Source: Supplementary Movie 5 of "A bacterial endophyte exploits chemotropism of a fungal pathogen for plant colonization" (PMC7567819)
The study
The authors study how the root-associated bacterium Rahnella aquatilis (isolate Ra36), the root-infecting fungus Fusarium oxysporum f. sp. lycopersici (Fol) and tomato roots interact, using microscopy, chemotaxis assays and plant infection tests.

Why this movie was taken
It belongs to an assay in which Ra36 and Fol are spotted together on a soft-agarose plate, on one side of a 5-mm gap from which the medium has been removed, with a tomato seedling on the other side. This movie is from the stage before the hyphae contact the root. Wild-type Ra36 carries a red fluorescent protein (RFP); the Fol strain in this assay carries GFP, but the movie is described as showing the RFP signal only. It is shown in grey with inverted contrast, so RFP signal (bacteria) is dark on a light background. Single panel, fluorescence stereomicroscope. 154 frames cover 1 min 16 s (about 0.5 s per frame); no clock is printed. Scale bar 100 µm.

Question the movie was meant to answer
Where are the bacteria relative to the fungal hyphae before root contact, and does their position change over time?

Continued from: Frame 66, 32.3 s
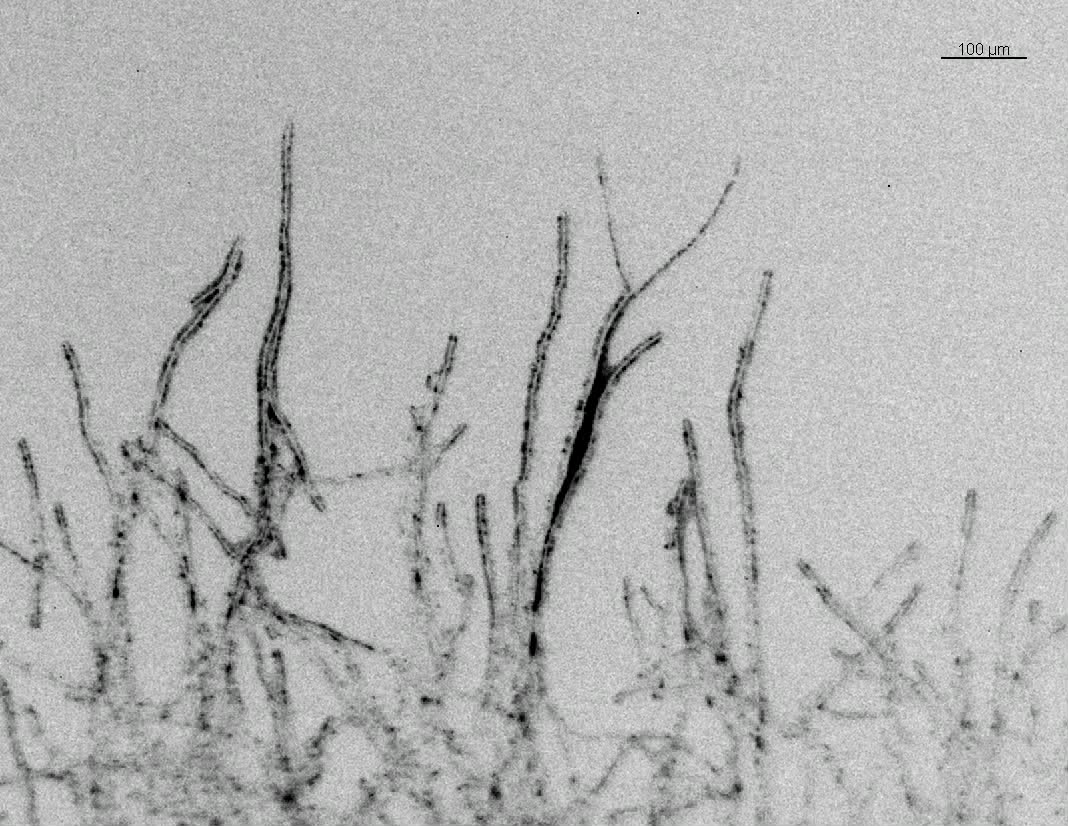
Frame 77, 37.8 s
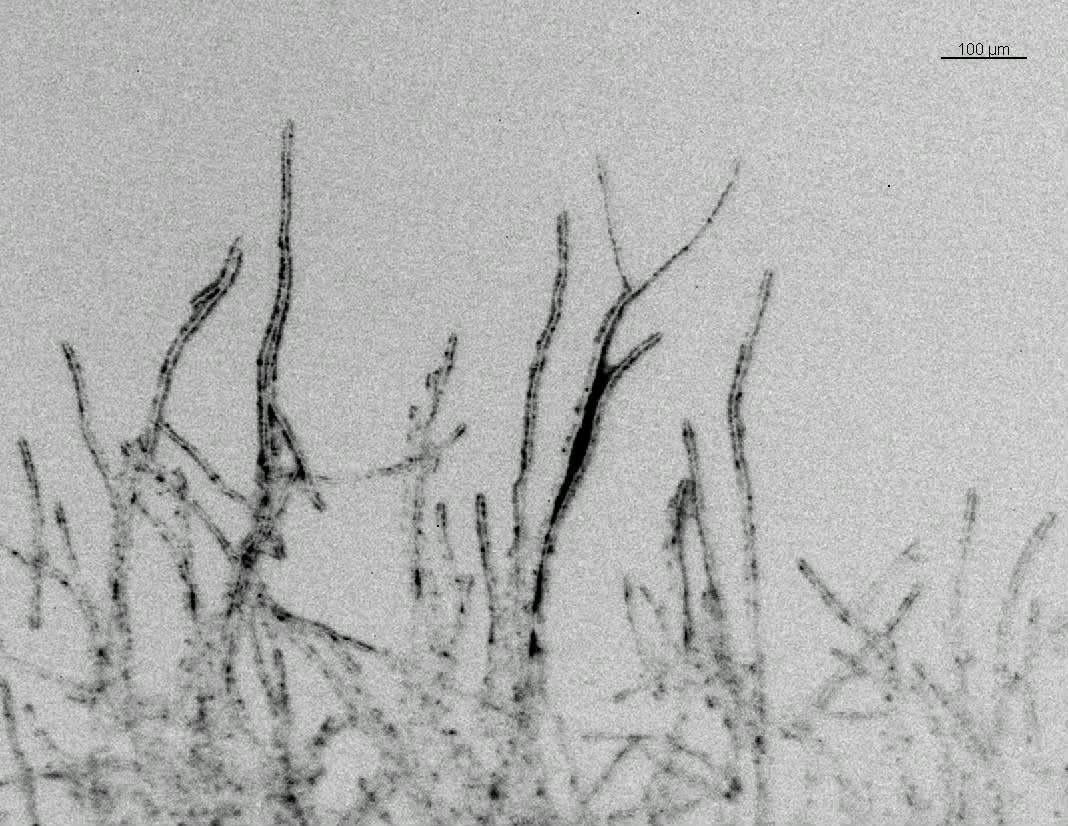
Ra36 gathers in the far part of the linking strand, so travel toward the neighbouring hypha has shifted where its cells lie. A group appears about 98 µm from the pool by 33.8 s and creeps to about 110 µm by 36–38 s, at only a few micrometres per second, and signal in the far stretch roughly doubles. The spot that was at about 75 µm at 33.3 s may have joined this group, but that last step is too large to follow. At 34.8 s the strand shows a gap midway with signal left on both sides, and it is continuous again at 37.8 s. The neighbouring hyphae stay visible throughout, so sparse cells leaving and re-entering this stretch are the likely cause.

Pooling also recurs: the patch where the short branch meets the strand is dark again by 35.8–37.8 s, and cells look denser where the oblique hypha joins the main strand at 37.8 s. The reservoir below the fork persists, Fol's tips do not measurably advance, and no Ra36 visibly enters the open gap.

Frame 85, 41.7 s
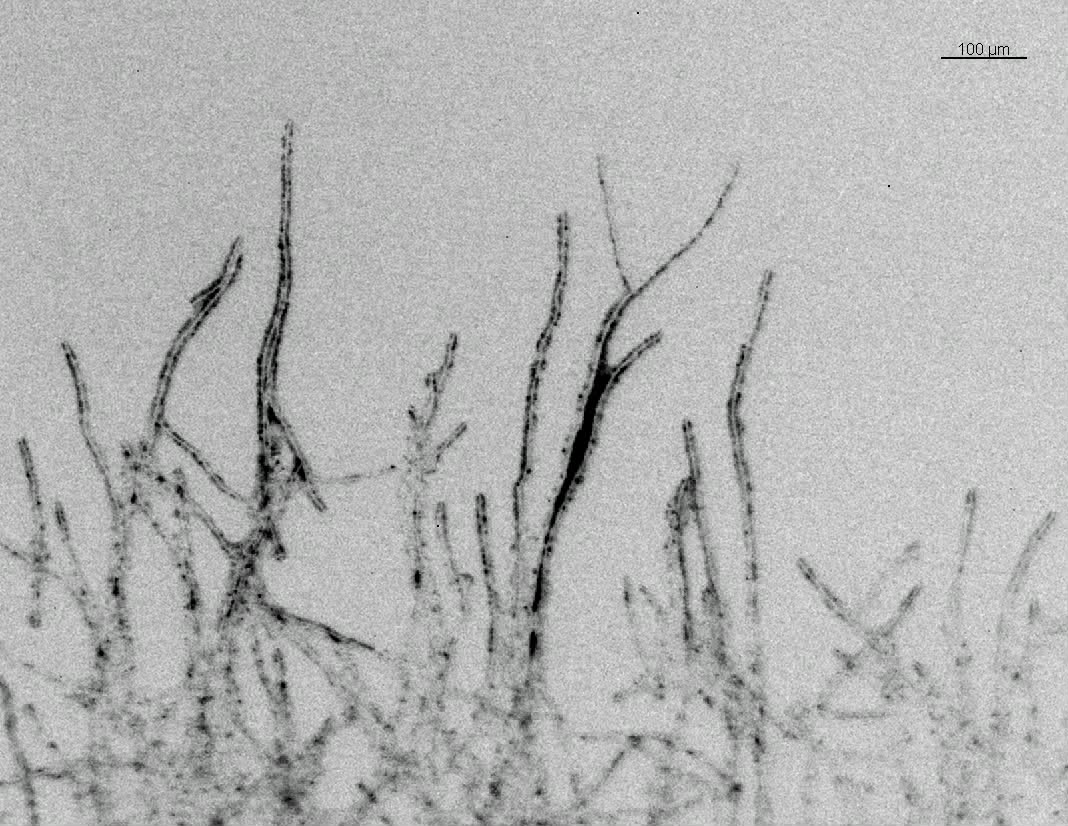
Ra36 keeps redistributing over Fol, and the tangled junction again holds its cells only briefly. The dense patch where the oblique hypha joins the main strand is strong at 37.8–38.2 s, then loosens into separate spots by 41.7 s. The wedge above it and the pool where the short branch meets the linking strand both remain, so nearby pools still turn over separately. The cells probably disperse along the connected water films.

On the linking strand, the group that had been creeping toward the neighbouring hypha reaches about 115 µm from the pool by about 40.3 s and stops there, roughly 20 µm short. At 41.7 s the visible trace ends at this group. The strand nearer the pool thins at 38.2 s and is faintly continuous by 39.7–40.2 s, so only a few cells occupy it at a time. A stop just before a meeting of two hyphae could reflect a thin place in the film or cells held to the surface, and it leaves physical contact between the hyphae unproven.

The reservoir below the fork persists, Fol's tips do not measurably advance, and the open gap gains no visible Ra36.

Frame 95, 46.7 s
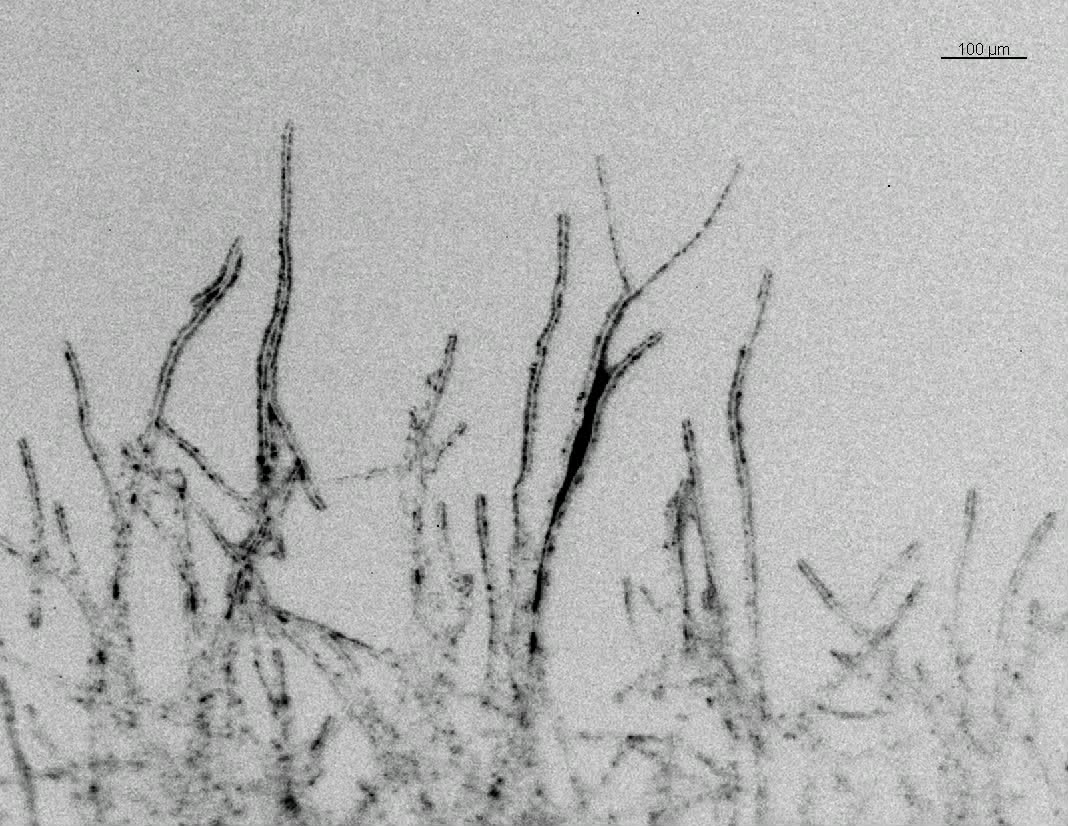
The Ra36 group that had stalled near the far end of the linking strand leaves it. It is still there at 42.2 s, signal lies farther toward the neighbouring hypha at 42.7 s, and the far stretch is nearly empty by 43.2 s. The cells have probably gone on to the neighbour, which would complete a slow crossing, although they cannot be told apart from cells already on that hypha. The far stretch then fills again, with spots about 95–100 µm from the pool at 44.7–45.7 s, so its emptiness lasts only a second or two.

The wedge on the tall hypha and the pool where the short branch meets the strand both keep their cells, so these angles can hold cells for longer than the looser crossing below.

On the side branch below that crossing, the lining looks more broken by 46.7 s, but its total signal is unchanged. Its cells have bunched into separate spots rather than left. The reservoir below the fork persists, Fol's tips do not measurably advance, and the open gap stays free of visible Ra36.

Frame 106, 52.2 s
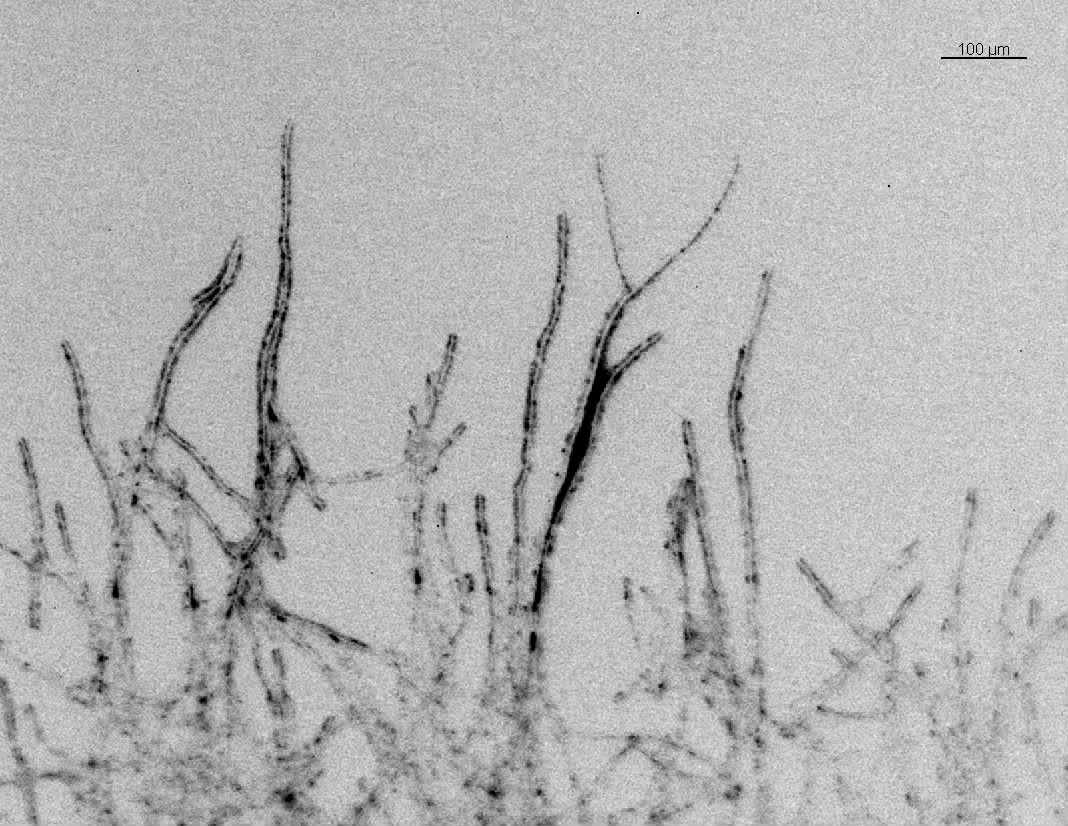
Some Ra36 cells lodge on the linking strand while others keep moving around them. From about 47.2 s a compact spot sits about 85 µm from the pool and is still there at 52.2 s, long outlasting the flicker of the signal beside it. A small group has probably attached to the hypha or been caught where its film narrows, although successive cells occupying one place would look the same. The stretches on either side alternate between lined and sparse, so the lodged cells do not seem to block traffic.

The pool where the short branch meets the strand and the wedge just above keep their cells, with changes no larger than flicker. The two clusters on the side branch below the tangled junction also stay, and the signal along that branch is steady overall while the cells between the clusters respace. Ra36 thus has held groups at several places, not only in the reservoir.

The reservoir below the fork persists, Fol's tips do not measurably advance, and the open gap stays free of visible Ra36.

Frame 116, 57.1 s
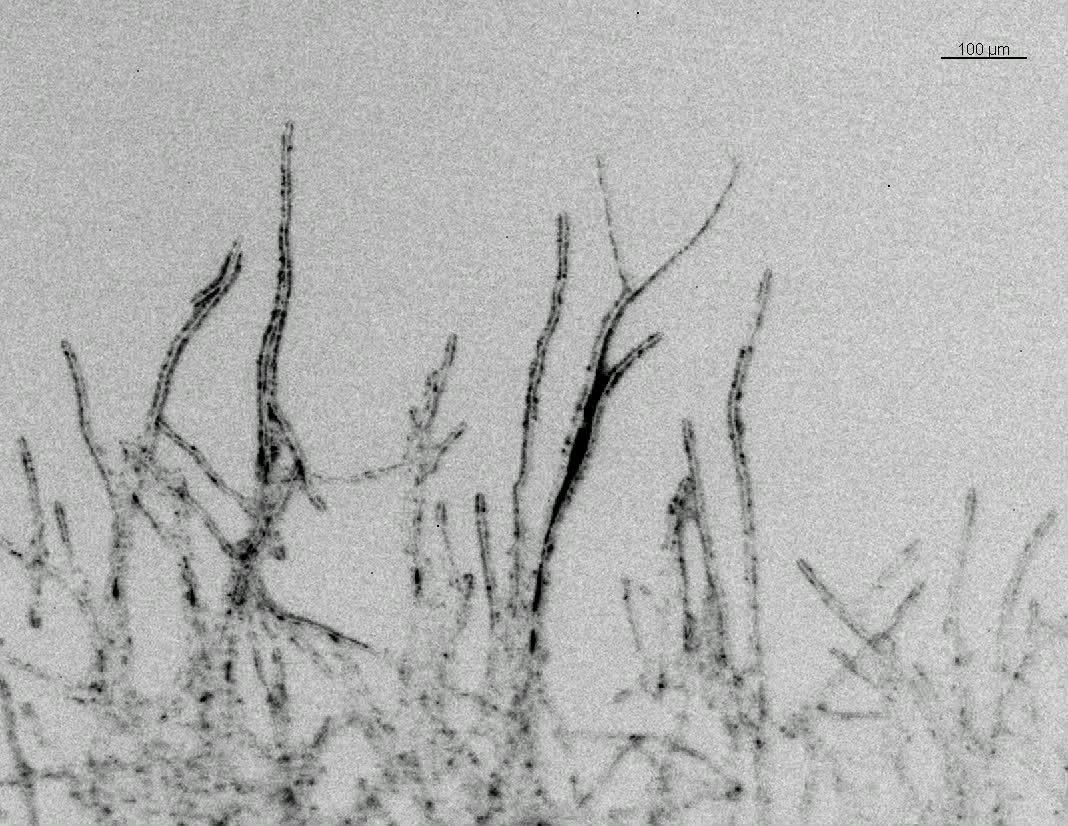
Ra36 leaves one pool as it gathers at another. The pool where the short branch meets the linking strand is full at 52.7–53.2 s, then loses about an eighth of its signal within half a second at 53.7 s and stays near that lower level to 57.1 s. At the tangled junction, the patch where the oblique hypha joins the main strand climbs from about 54.6 s and is dense by 56–57 s. Both changes are quick enough for motile cells passing through water-filled angles, but nothing here shows that cells went from one to the other.

On the linking strand, the spot about 85 µm from the pool remains in place, while signal nearer the pool and nearer the neighbouring hypha fades in turn. Moving cells therefore still pass a lodged group, with no complete crossing resolved.

The outer cluster on the side branch dims at about 54 s and is back within two seconds, another brief loss that its neighbours do not share. The reservoir persists, Fol's tips do not measurably advance, and the open gap stays free of visible Ra36.

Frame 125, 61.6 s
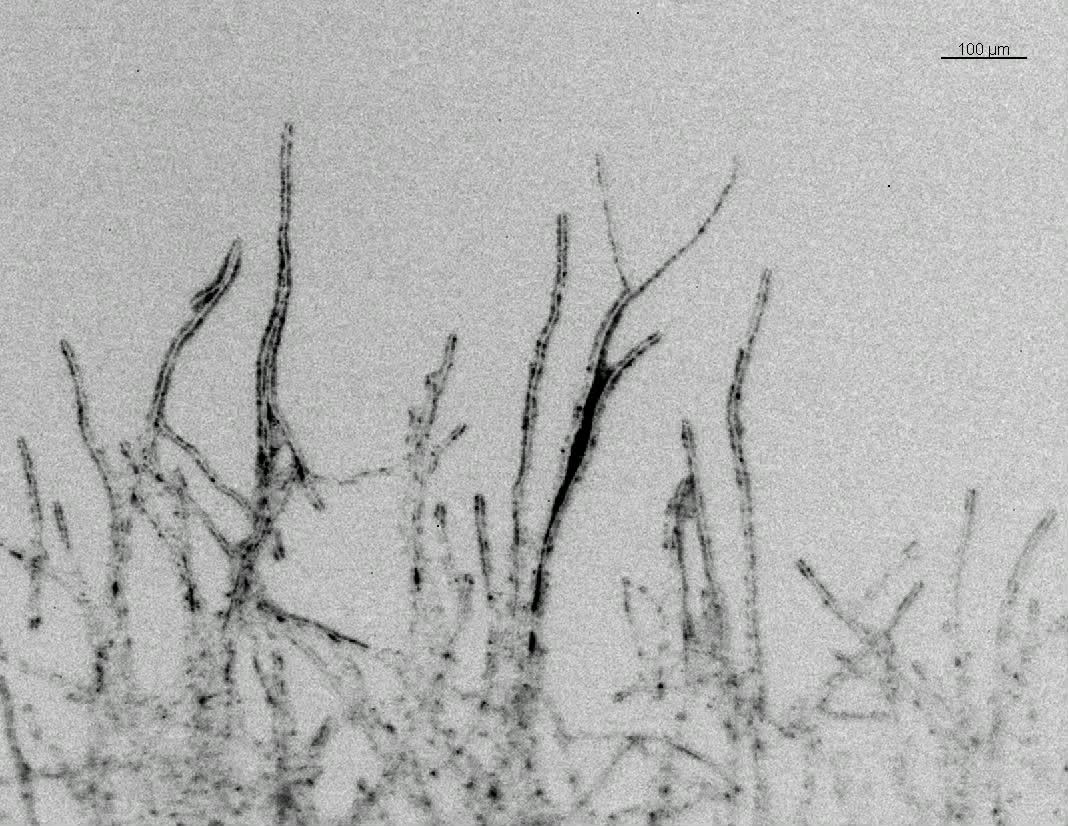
Ra36 keeps exchanging cells along Fol, and the tangled junction again loosens. The dense patch where the oblique hypha joins the main strand, present at 57.1–57.6 s, breaks into separate spots by about 59.6–60.1 s and loses about a fifth of its signal, as it did earlier. Cells probably disperse along the connected films, since neighbouring hyphae do not fade with it.

On the linking strand, one row shows a spot travelling from about 83 to 48 µm from the pool between 57.7 and 60.6 s, roughly 12 µm per second toward the tall hypha. It starts beside the lodged group, so some of those cells may have let go. In the other row a spot shifts by less than 10 µm and returns to about the same place. Travel and retention are thus side by side on one hypha.

The pool where the short branch meets the strand and the wedge above it stay occupied, with changes no larger than flicker. The reservoir below the fork persists. Fol's tips do not measurably advance, and no Ra36 visibly enters the open gap, so turnover continues within an unchanged reach.

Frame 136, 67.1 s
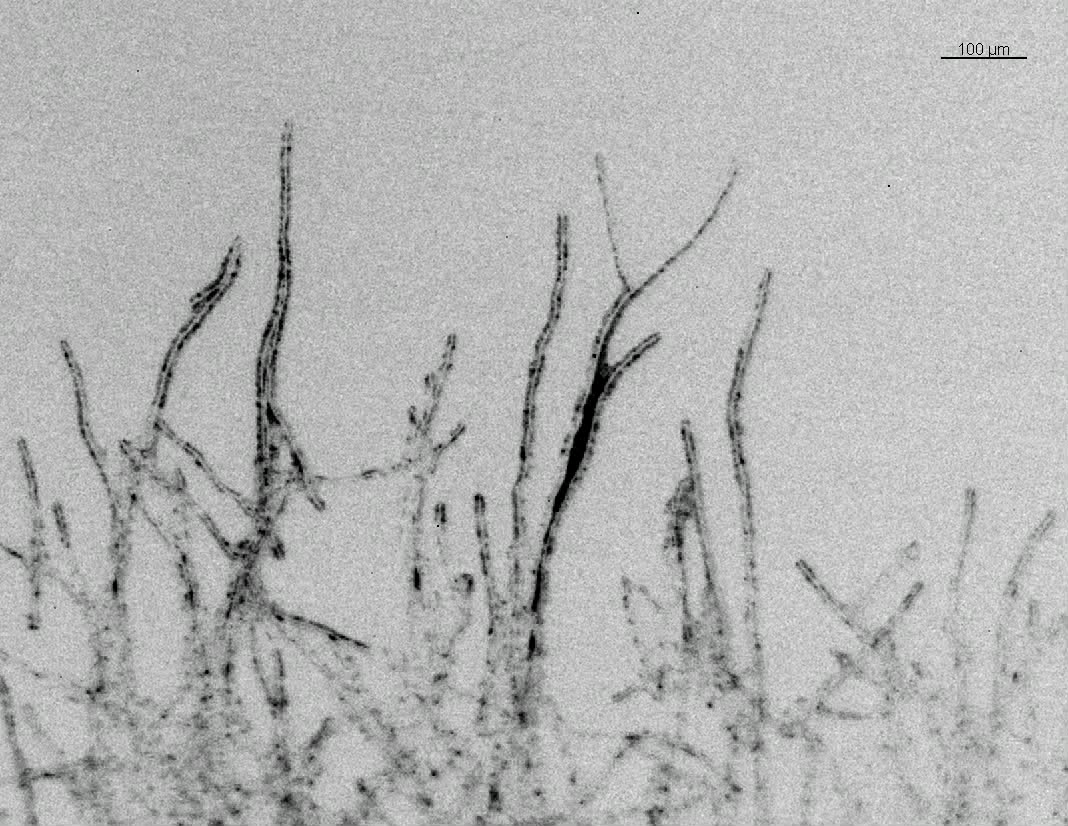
Ra36 drains from one pool and collects at a hyphal tip. The pool where the short branch meets the linking strand loses about a quarter of its signal between about 62 and 65.6 s, the largest fall at that site in the movie so far. Over 64.6–66.1 s a darker streak spreads up the short branch from it, and the linking strand becomes more densely occupied, so the pooled cells have probably moved into both films. The wedge above stays occupied.

On a short hypha near the neighbouring hypha, the two rows at the end darken from about 61.6 s, with signal there up by roughly 40% by 63–66 s, while the lower stretch becomes hard to trace. Cells have probably swum up that hypha and crowded at its end, as they do on a single Fol hypha in the study's companion movie.

On the linking strand, the lodged group stays 80–90 µm from the pool and is darkest around 65–67 s, as if passing cells add to it. The reservoir below the fork persists, Fol's tips show no measurable growth, and no Ra36 visibly enters the open gap.

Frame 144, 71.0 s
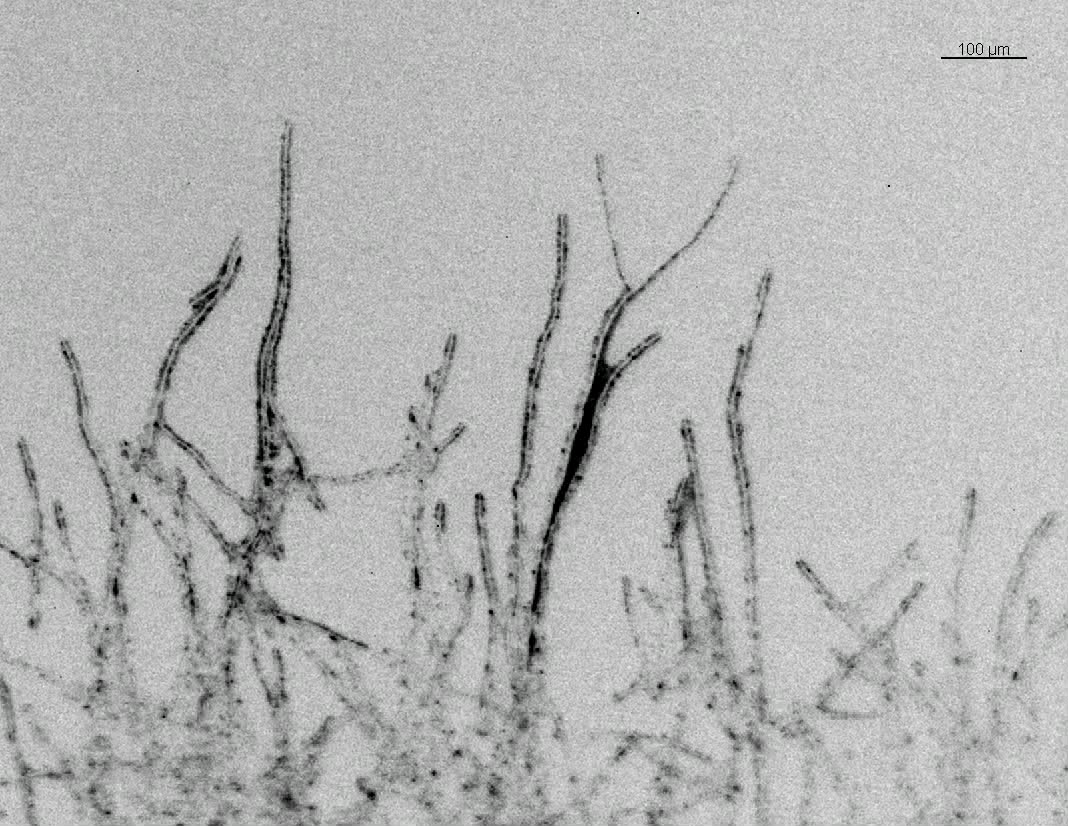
Ra36 breaks out of the lodged group on the linking strand, and its cells go both ways. In one row, signal shifts from about 85–90 µm from the pool to about 67 µm by 68.6 s, toward the tall hypha. In the other row, a spot moves from about 103 to 110 µm between 67.6 and 70 s, toward the neighbouring hypha. Opposite movements on one hypha at the same time are hard to explain by a single flow along the film and fit swimming cells better. The group had held for about 20 s, so attachment here is loose and reversible.

The strand now carries more signal than it did in the first minute, while the pool at its base stays low, consistent with cells having spread out from that angle. The crowd at the end of the short hypha nearby persists until about 70 s, with its lower stretch still nearly clear.

The wedge on the tall hypha looks lighter at 71.0 s, with distinct spots in the main strand just below, so its cells may be dispersing. The reservoir below the fork persists, Fol's tips do not measurably advance, and the open gap stays free of visible Ra36.

